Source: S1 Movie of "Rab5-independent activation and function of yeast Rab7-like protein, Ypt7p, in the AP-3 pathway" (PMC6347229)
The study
The authors delete genes for Rab GTPases and their partners in living budding yeast (Saccharomyces cerevisiae) and use fluorescent markers to test how cargo reaches the vacuole by different routes. Vps21p is a yeast Rab5; Ypt7p is the yeast Rab7.

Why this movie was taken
It follows a marker of one route, the AP-3 pathway, alongside an endocytic dye. Pho8-GFP (green in the merge) is a vacuolar alkaline phosphatase carried by AP-3. FM4-64 (red) is a lipophilic dye taken up by endocytosis; in wild-type cells it reaches the vacuole within about 20 min. Columns: Pho8-GFP, FM4-64, merge. Rows, by the printed labels: ypt7 mutant above, vps21 ypt7 double mutant below (the caption says wild-type instead of ypt7; the label is followed here). Cells were grown at 25°C. Fluorescence microscopy, one frame every 2 s, clock 00:00 to 00:58. No scale bar is visible.

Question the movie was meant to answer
Where are Pho8-GFP and FM4-64 in each mutant, how far do they overlap, and does this change over a minute?

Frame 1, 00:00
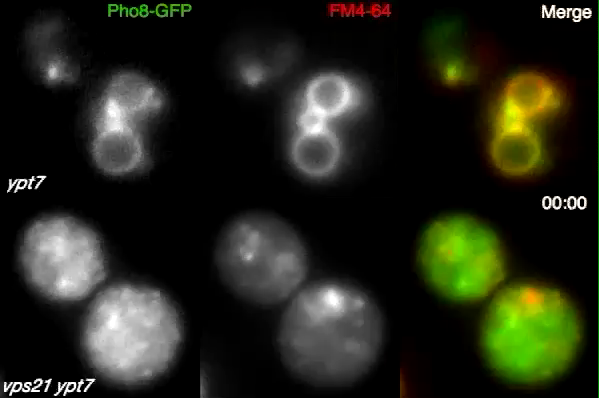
Two membrane routes converge on the yeast vacuole. AP-3 carries Pho8, a transmembrane protein, directly from the Golgi, while FM4-64 enters the plasma membrane and travels inward through endosomes. From other work, Vps21p (Rab5) organises early endosomal tethering and fusion, and Ypt7p (Rab7) binds the HOPS tether for fusion at the vacuole, where HOPS also tethers AP-3 carriers (PMC7560216). The movie asks where each cargo sits when Ypt7p, or both Rabs, are missing.

In the row labelled ypt7, both cargoes share membranes: FM4-64 outlines two round vacuoles with darker lumens, and Pho8-GFP marks the same rims, most clearly on the lower one. Both also label the material between them, where FM4-64 faintly outlines a third, much smaller ring, probably a small vacuole. Such large vacuoles are unexpected, since ypt7 cells typically have fragmented ones (PMC9562215); they would fit the caption's "wild-type" better, so this row is an uncertain reference.

The vps21 ypt7 cells show no vacuolar ring. Pho8-GFP spreads in a mottled pattern throughout each cell, as if held in many small, unresolved membranes. These could be carriers or tiny vacuoles, since the double mutant is reported to have vacuoles like those of ypt7 (PMC9562215); ER retention or background could contribute. FM4-64 has been internalised but collects in a few clusters, and these only partly match the brightest Pho8-GFP patches. The two cargoes therefore seem to sit largely in different compartments. One frame cannot show whether these move or exchange contents.

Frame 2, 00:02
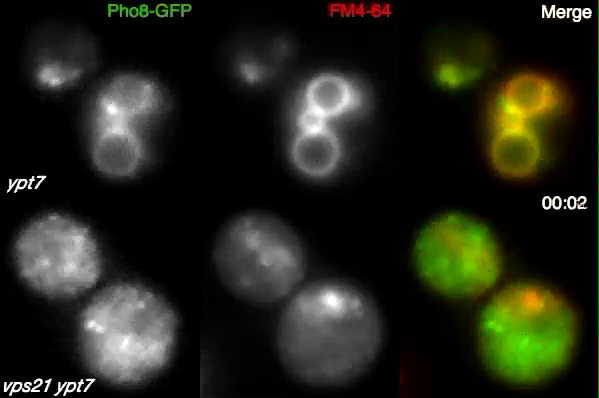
Without both Rabs, the Pho8 pattern is replaced within 2 s, while much of the endocytosed dye stays put. In the larger vps21 ypt7 cell a pair of bright puncta now sits near the periphery, and other patches have appeared or faded, so the new mottling bears almost no relation to the old. Small carriers or tiny vacuoles could move this far by thermal motion. However, both cells also shift by about 4% of a cell diameter in the Pho8 image and look sharper there, so a new focal plane probably accounts for much of the change, and ER retention seen at another depth is not excluded. The larger cell's main FM4-64 cluster keeps its place, as expected of a bigger or tethered endosomal aggregate, and the new Pho8 puncta carry little dye. The smaller cell's dye clusters do change shape and brightness, so not all are fixed.

In the ypt7 row, both vacuolar rims persist with both cargoes. Only the bright Pho8 material beside them is redistributed, suggesting mobile structures near a stable vacuole or another change of focus. No fusion is visible.

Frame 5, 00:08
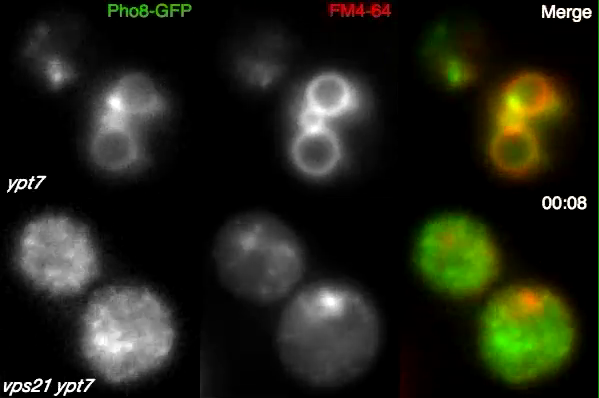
Without both Rabs, Pho8 membranes keep regrouping without delivering cargo to a visible vacuole. In the larger vps21 ypt7 cell, the peripheral pair of Pho8 puncta is still recognisable at 00:04, blurs into a broader patch by 00:06, and is gone as a pair by 00:08, when a bright band lies deeper in that side of the cell. The carriers could have drifted, clustered briefly or left focus, and 2 s sampling cannot tell these apart. The main FM4-64 cluster stays in place and gains no obvious Pho8, which fits a separate stalled endosomal compartment.

In the smaller cell, a mobile endosome probably leaves the dye cluster nearest the larger cell. A compact dye punctum stands beside that cluster at 00:04, then lies farther from it at 00:06 and 00:08, about a tenth of a cell diameter away from its start, dimming as it goes. The two dye clusters themselves keep their sites.

In the ypt7 row, FM4-64 holds both vacuole rims steady. Pho8 on them fades and recovers between frames, probably from focus rather than protein leaving the membrane. The earlier redistribution of Pho8 beside these vacuoles may therefore also be partly focus.

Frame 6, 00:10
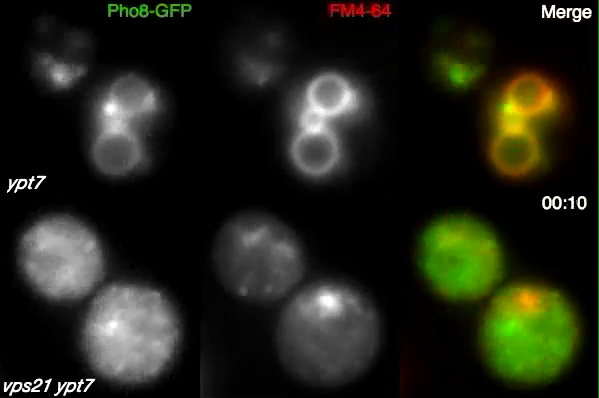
Without both Rabs, Pho8 and the endocytosed dye still show no common destination. In the larger vps21 ypt7 cell, the Pho8 band seen at 00:08 is reduced to one compact bright spot, well away from the FM4-64 cluster, which has not moved. The smaller cell's dye is less fixed: two small puncta appear near the cell edge and the upper cluster lengthens, probably as endosomes drift into view.

Pho8 looks smoother across both cells, but this is unlikely to be release into the cytosol, because Pho8 is membrane-anchored. Both cells also shift in the Pho8 channel but not in the dye channel, so focus or stage movement probably contributes. Some earlier Pho8 "movement" may share this cause, and overlap of the smallest puncta is unreliable.

In the ypt7 row, Pho8 now brightens beside the upper vacuole where dye was already present, supporting shared membranes there. Both vacuoles remain separate.

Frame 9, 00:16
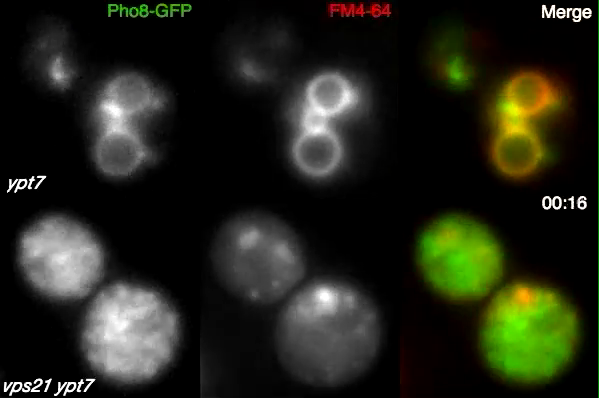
Without both Rabs, Pho8 stays on many small membranes that keep regrouping without building a vacuole. In the larger vps21 ypt7 cell, the compact Pho8 spot persists to 00:12, becomes two or more patches by 00:14 and a broader patch by 00:16, all in the same part of the cell. This suggests a loose crowd of carriers jostling locally, though focus changes could look similar. Finer mottling partly returns in this cell, but the smaller cell's Pho8 stays smoother than in the first 8 s, as expected if its focus has not recovered.

Endocytosed dye changes more slowly. The larger cell's FM4-64 cluster holds its place, still without a matching Pho8 peak. In the smaller cell the elongated upper cluster becomes compact. Small puncta are seen near the edge through the interval, but at different sites from frame to frame, which suggests mobile endosomes or several passing through focus, not fixed ones.

In the ypt7 row, both vacuoles remain separate and carry both cargoes. A faint Pho8 projection with little dye, hinted at before, becomes clearer beside the lower one by 00:16, possibly a nearby carrier; no fusion is visible.

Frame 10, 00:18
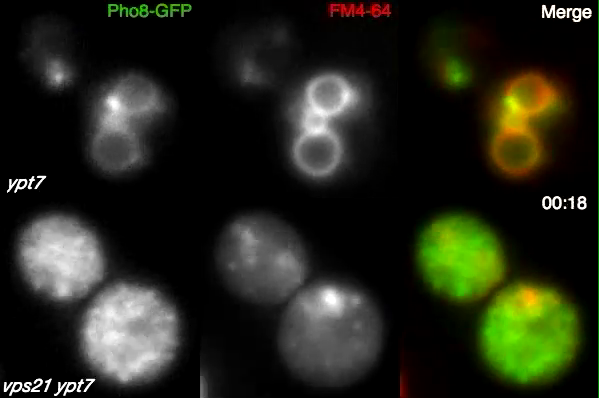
Without both Rabs, Pho8-bearing membranes regroup again while the main dye-filled endosomal cluster holds. In the larger vps21 ypt7 cell, the broad Pho8 patch breaks into several smaller ones, as expected if it was a loose crowd of carriers rather than one fused compartment. Its FM4-64 cluster persists, with small dye puncta clearer beside it, probably neighbouring endosomes coming into focus.

In the smaller cell, the two dye puncta are no longer where they were at 00:16, a fainter one lies at another part of the cell edge, and the compact upper cluster spreads out again. Endosomes moving within the cell or through focus would explain this. A Pho8 patch appears close to where one of those puncta was but carries little dye, so this is not evidence of exchange. The dye image also shifts slightly against Pho8, making fine overlap unreliable.

In the ypt7 row, FM4-64 shows the small ring between the two larger vacuoles more clearly than at the start, supporting a third, small vacuole there. Pho8 dims on the large rims and the lower projection nearly fades, while a compact Pho8 spot stands out beside the upper vacuole; the dimming is probably focus, not delivery.

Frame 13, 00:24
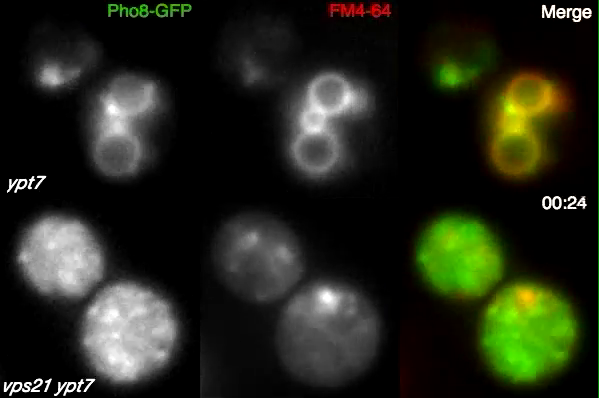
In the row labelled ypt7, the third, small vacuole now sits clearly against the two large ones. FM4-64 outlines its ring distinctly from 00:20 to 00:24, and by 00:24 Pho8 brightens there and along part of the upper vacuole's rim. The neighbouring cell's Pho8 changes abruptly at the same moment, so a focus shift is more likely than new delivery. The three compartments touch without merging, as expected if fusion lacks Ypt7p, but 6 s is too short to test that.

Without both Rabs, Pho8 in the vps21 ypt7 cells resolves into sharper puncta that change between frames, again suggesting many small carriers. The larger cell's main dye cluster holds without a matching Pho8 peak, and small dye puncta persist beside it. In the smaller cell, the faint dye punctum near one edge brightens at 00:20, with another elsewhere along the edge, and has disappeared by 00:22. Such endosomes probably drift through focus.

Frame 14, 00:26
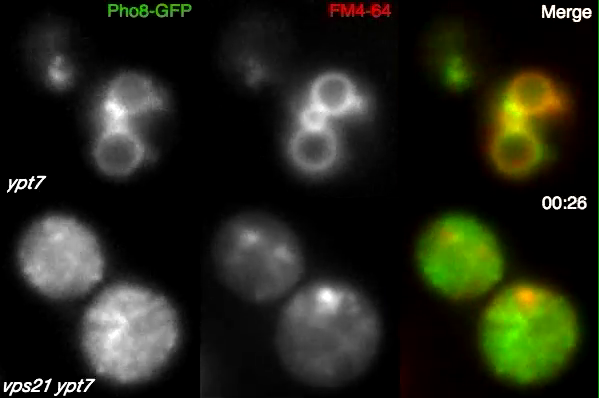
In the row labelled ypt7, the touching vacuoles begin to move as one group. In the dye image the upper vacuole swings sideways and the lower one the opposite way, tilting the line between them by about 5° while they keep their size and spacing, as if mechanically held together. The lower vacuole does not move in the Pho8 image, so the two channels probably do not catch the same instant, which weakens frame-by-frame comparison of fast-moving structures. The three vacuoles remain distinct. The neighbouring cell's Pho8 crescent becomes a compact patch with weak dye there.

Without both Rabs, Pho8-bearing membranes rearrange again within 2 s, but still build no vacuolar rim. In the larger vps21 ypt7 cell, the separate bright patches give way to streaks that converge toward the middle of one side. These could be carriers lined up or blurred by motion during the exposure, or short tubules or sheets brought into focus; one frame cannot establish tubules. The smaller cell's Pho8 loses most of its patches, probably through focus. One remaining spot, at a site bright since 00:22, lies close to the upper dye cluster, but proximity alone does not show exchange. The main FM4-64 clusters hold in both cells, while the small dye puncta beside the larger cell's cluster fade.

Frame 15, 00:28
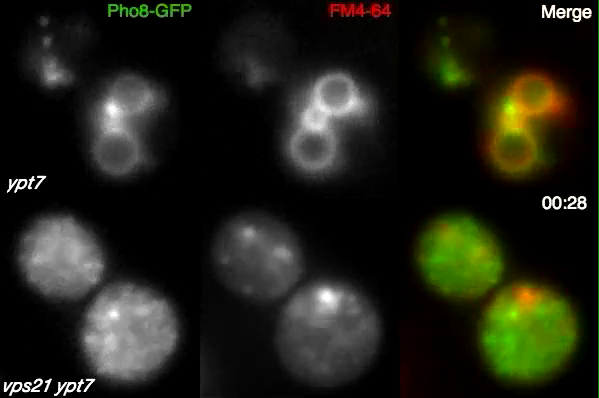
Without both Rabs, the converging Pho8 streaks last no longer than one sample. By 00:28 the larger vps21 ypt7 cell instead has one compact bright spot, with separate patches deeper on the same side. A stable tubule or sheet should have persisted unless it left focus, so small carriers that briefly lined up or blurred together again seem more likely. The bright spot lies near the main FM4-64 cluster but remains distinct from it.

In the smaller cell, the Pho8 spot beside the upper dye cluster is gone while the dye remains, which suggests a chance encounter or focus change, not a lasting shared compartment. Dye puncta near the cell edge reappear, so these endosomes probably move in and out of focus.

In the ypt7 row, the dye-outlined vacuoles swing further, to about 10° from their position at 00:24, yet stay in contact without fusing. The Pho8 image still does not follow, so cargo fringes around these rims reflect movement between exposures, not sorting. The neighbouring cell shows two Pho8 puncta beyond its main patch, with no clear matching dye; a similar punctum was there at 00:04 and 00:12, so they may be persistent compartments, such as Golgi elements, that come in and out of focus. Pho8 is again concentrated beside the upper vacuole.

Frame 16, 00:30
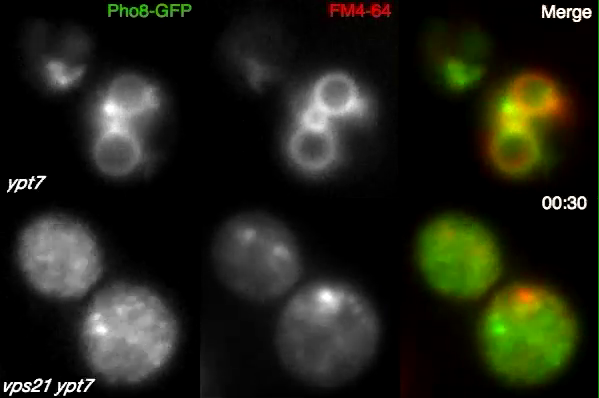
Without both Rabs, Pho8 carriers again regroup independently of the endocytosed dye. In the larger vps21 ypt7 cell, the compact Pho8 spot of 00:28 gives way to a brighter, closely paired patch nearer the cell edge and farther from the FM4-64 cluster, which holds its place. If this is the same group of carriers, its closeness to the dye was a passing encounter, but at 2 s sampling it could equally be a different group. In the smaller cell, the two main dye clusters persist while the faint puncta near the edge vanish again, probably out of focus.

In the ypt7 row, the vacuole group stays tilted in the dye image at the position reached at 00:28, so the swing has paused. The neighbouring cell loses its two separate Pho8 puncta and its compact patch opens back into a crescent, as in earlier focus changes, so the puncta cannot be identified as AP-3 carriers or Golgi. Pho8 also brightens on the far side of the upper vacuole, where dye already marked membrane, which supports a shared compartment there more than new delivery. The three vacuoles remain unfused.

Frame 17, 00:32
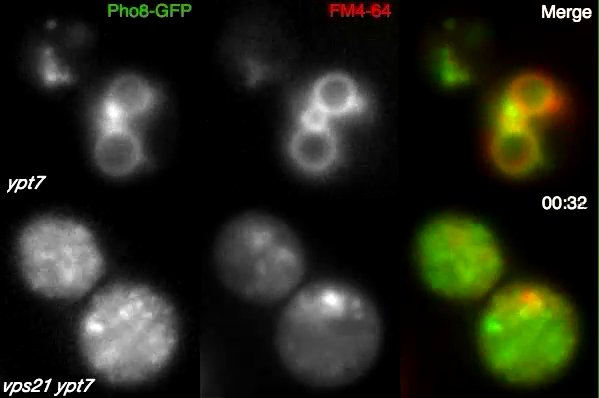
Without both Rabs, one group of Pho8 carriers now stays put for a full sample. In the larger vps21 ypt7 cell, the bright pair near the edge is still there but has closed into a single elongated spot, probably carriers packed together, since fusion cannot be resolved. More Pho8 puncta sharpen just inward of the FM4-64 cluster. They lie beside the dye peak and do not coincide with it, so the two cargoes are neighbours here without clear sharing. The cluster and its small companion endosomes persist. In the smaller cell, the dye clusters spread and dim as the cell shifts slightly in that channel, so focus or movement may be responsible.

In the ypt7 row, Pho8 fades on the far side of the upper vacuole while dye remains, so the shared compartment I inferred there at 00:30 is less secure. The neighbouring cell's crescent tightens and a separate Pho8 punctum without matching dye appears opposite, again of uncertain identity. The three vacuoles remain separate.

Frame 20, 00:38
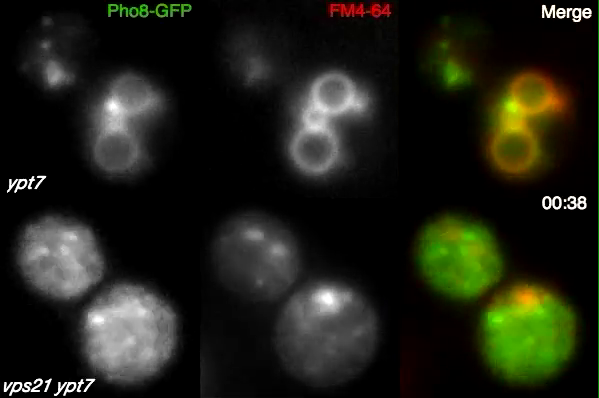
In the smaller vps21 ypt7 cell, Pho8 and endocytosed dye still sit on neighbouring membranes with no clear overlap. The dye blurs at 00:34 and 00:36 and sharpens at 00:38 into two compact clusters at their earlier sites, while Pho8 resolves into distinct patches. The larger cell's dye sharpens too, which points to refocusing, not new compartments, so the dye's spreading and dimming at 00:32 was probably also focus. The nearest Pho8 and dye peaks lie close but do not match, and a dye punctum near the cell edge brightens again.

In the larger cell, Pho8 has an edge spot and a second, inner spot at 00:34, only an inner one at 00:36, and an edge spot again by 00:38. Separate groups fading in and out of focus would explain this without one group travelling back and forth. The main FM4-64 cluster never leaves its place.

In the ypt7 row, the vacuoles begin to swing back toward their earlier line. The dye-bearing membrane on the upper vacuole's far side, a thickened rim at the start, now projects outward, probably a small vacuole or endosome pressed against it. Pho8 dims on the large rims and narrows to one spot beside the upper vacuole, brighter there than the dye, perhaps a docked carrier. In the neighbouring cell, a Pho8 punctum lasts from 00:36 to 00:38 without matching dye.

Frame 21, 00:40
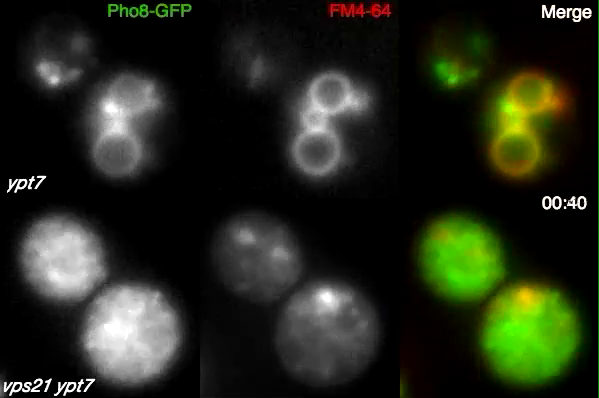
Without both Rabs, Pho8-bearing membranes regroup once more and still form no vacuolar rim. In the larger vps21 ypt7 cell, the compact spot near the edge is replaced by a broad bright region deeper on the same side. The crowd of carriers may have spread inward, or a different group has come into focus. The smaller cell loses its sharp Pho8 patches and shows a broader one on the opposite side. Pho8 brightens and blurs throughout both cells at once, too fast for new synthesis, so focus or image scaling is probably responsible. The main FM4-64 clusters persist in both cells without following the Pho8, which again fits separate stalled compartments.

In the ypt7 row, the vacuoles swing most of the way back to the line they held at 00:24, still touching and unfused. Their shared excursion suggests a linked group rocking in the cell, though movement of the whole cell is possible. Pho8 remains beside the upper vacuole and returns on its far side, where dye has persisted, restoring some support for a shared membrane there. The neighbouring cell's separate puncta vanish while its main patch widens.

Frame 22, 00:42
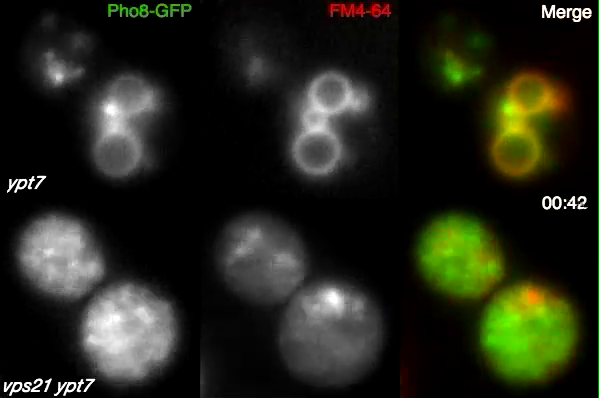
Without both Rabs, the Pho8 crowd loosens while endocytosed dye stays clustered. In the larger vps21 ypt7 cell, the broad Pho8 region of 00:40 breaks into several patches, with a separate one toward the opposite side. Dispersal within 2 s fits loosely gathered small carriers better than one fused compartment, though a different focal plane could also reveal separate patches. Dye-bearing endosomes flanking the main FM4-64 cluster become clearer, and the smaller cell's upper dye cluster draws out toward the cell edge, perhaps as several endosomes lined up.

The larger cell's dye cluster looks less mixed with Pho8 in the merge, but both cells shift in opposite directions in the two channels, so this is not evidence that the cargoes separated.

In the ypt7 row, three unfused vacuoles persist. Pho8 dims slightly on the upper vacuole's far side while dye remains, and the neighbouring cell's faint Pho8 puncta return without clear matching dye, probably through focus.

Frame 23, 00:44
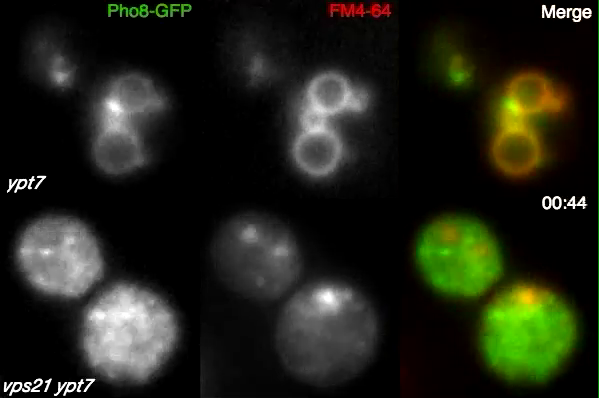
Without both Rabs, Pho8 and endocytosed dye sharpen into separate spots in the smaller vps21 ypt7 cell. FM4-64 condenses into two compact clusters with a punctum nearer the edge, while the brightest Pho8 puncta lie between and beside them. The sharpest Pho8 punctum occupies the same site as at 00:42, so at least one Pho8 compartment there is not moving quickly. The dye sharpens in both cells as they shift together, so refocusing is likely. The drawn-out dye cluster of 00:42 may therefore have been blur or motion, not the lined-up endosomes I suggested.

In the larger cell, the main dye cluster persists while its flanking endosomes mostly fade. Pho8 breaks into finer patches, with one brighter spot near the edge away from the dye, as expected of loosely gathered carriers. The cluster looks more mixed with Pho8 in the merge, but the dye image has shifted back, so this is not evidence of cargo mixing.

In the ypt7 row, the three vacuoles are back on their original line and remain separate. The dye-bearing body on the upper vacuole's far side now stands out from the rim as a distinct projection, probably a small vacuole or endosome still attached or pressed there. The neighbouring cell's faint Pho8 puncta vanish again, probably out of focus.

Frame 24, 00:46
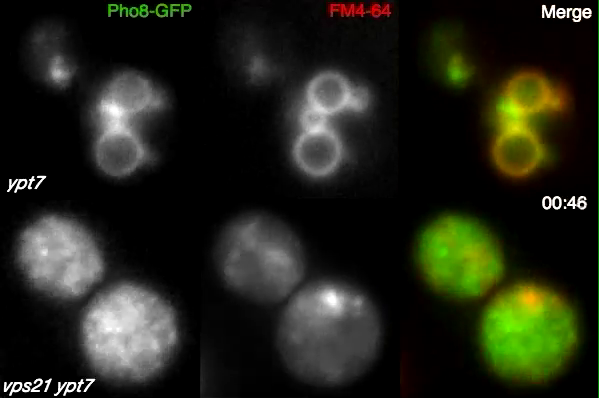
In the smaller vps21 ypt7 cell, the endocytosed dye loses its compact clusters and appears as broad, faint bands around a darker, roughly round area. Endosomes are unlikely to disassemble within 2 s across the whole cell. Both cells shift together in the dye image and the larger cell also loses some sharpness, so the dye image has probably changed focus, as it did around 00:34. The larger cell's main FM4-64 cluster remains bright beside a clearer companion endosome. The darker area was also visible from 00:04 to 00:08, so it is probably a lasting dye-poor region, perhaps the nucleus, but it is too blurred to call a vacuole.

Pho8 keeps its sharp punctum in the smaller cell at the site it has held since 00:42, while other patches broaden. This favours a confined compartment there over a freely drifting carrier. In the larger cell, the bright Pho8 spots near the edge merge into a smoother, broader region, again fitting loosely gathered carriers or blur, and still form no rim.

In the ypt7 row, the small vacuole's dye ring and the projecting dye-bearing body beside the upper vacuole both persist. Pho8 clarifies on the lower rim and in a faint projection beside it that carries little dye. The three vacuoles remain unfused.

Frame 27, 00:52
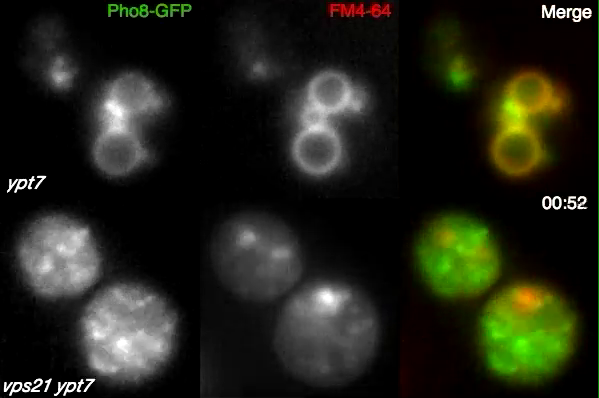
Without both Rabs, Pho8 membranes and the main dye-filled endosomes again resolve into separate groups. In the smaller vps21 ypt7 cell, FM4-64 is still banded around the dark area at 00:48, with a bright paired punctum beside it, then returns to two compact clusters by 00:50 near their earlier positions. This supports loss of focus at 00:46 over endosome disassembly; the dark area becomes less distinct but remains dye-poor. One Pho8 punctum holds nearly the same site through 00:50, about 8 s in all, so not every Pho8 compartment is freely mobile. Several sharp patches replace the smooth background at 00:52.

In the larger cell, Pho8 stays crowded on one side through 00:50, then separates into discrete patches, the brightest well away from the dye cluster. Loosely gathered carriers dispersing, or a focus change, could explain this. The dye cluster holds without a matching Pho8 peak.

In the ypt7 row, Pho8 dims on the lower vacuole's rim at 00:50 and recovers by 00:52, while dye stays steady. The Pho8 projection beside it fades and returns in the same place, so it is probably an attached or docked membrane and not a passing carrier. The three vacuoles remain unfused, and the dye-bearing body still projects from the upper one.

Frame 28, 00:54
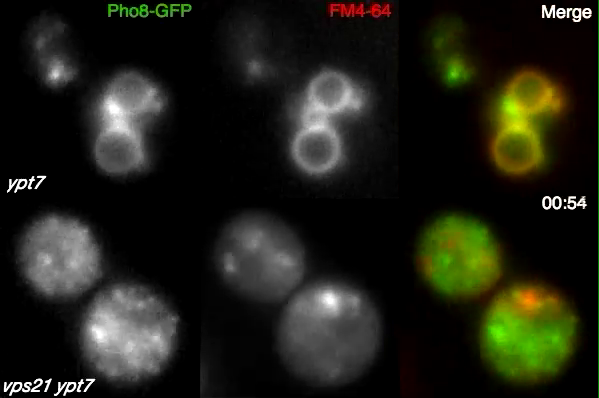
Without both Rabs, some Pho8 membranes hold their place while others disappear within 2 s. In the larger vps21 ypt7 cell, the brightest patch of 00:52 fades, but the one near the edge stays put and brightens, so it is probably a local crowd of carriers and not a newly arrived group. The main FM4-64 cluster persists far from it, with a companion endosome clearer beside it.

In the smaller cell, one Pho8 spot survives while the rest smooth out. The upper dye cluster dims and a punctum reappears near the cell edge, close to that Pho8 spot but distinct from it. Endosomes moving through focus would explain this better than new uptake or cargo exchange.

In the ypt7 row, the Pho8 projection beside the lower vacuole is less distinct, so its attachment remains unproven. The small vacuole's dye ring stays visible, both large vacuoles keep their shared rims, and the dye-bearing body still projects from the upper one. No fusion is visible.

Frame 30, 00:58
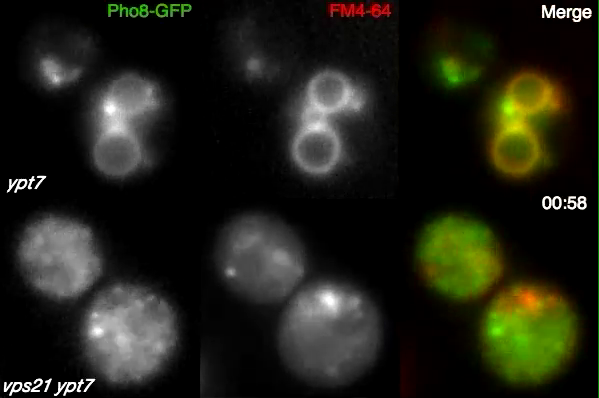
Without both Rabs, the two cargoes end the minute on largely separate membranes, with neither delivered to a visible vacuole. In the larger vps21 ypt7 cell, the Pho8 spot near the edge holds its place from 00:54 to 00:58 and becomes more compact. Its carriers are probably confined or tethered there, though a cluster of tiny vacuoles would look the same and fusion cannot be resolved. Other Pho8 briefly borders a dark area at 00:56, perhaps an organelle such as the nucleus, but not a lasting vacuolar rim. The main FM4-64 cluster stays put throughout.

In the smaller cell, the dye punctum near the edge keeps its site, dims and then sharpens while the Pho8 spot near it fades, so their closeness at 00:54 was not a lasting shared compartment.

In the ypt7 row, both large vacuoles keep shared rims without fusing, the small vacuole's dye ring grows faint, and the dye-bearing body still projects from the upper vacuole's far side. Pho8 concentrates in a spot on the opposite side, next to the small vacuole, that lacks an equally strong dye peak. The neighbouring cell's Pho8 reopens into a crescent. One minute shows persistent separation in the double mutant, but the row's uncertain genotype limits what it says about losing Ypt7p alone.

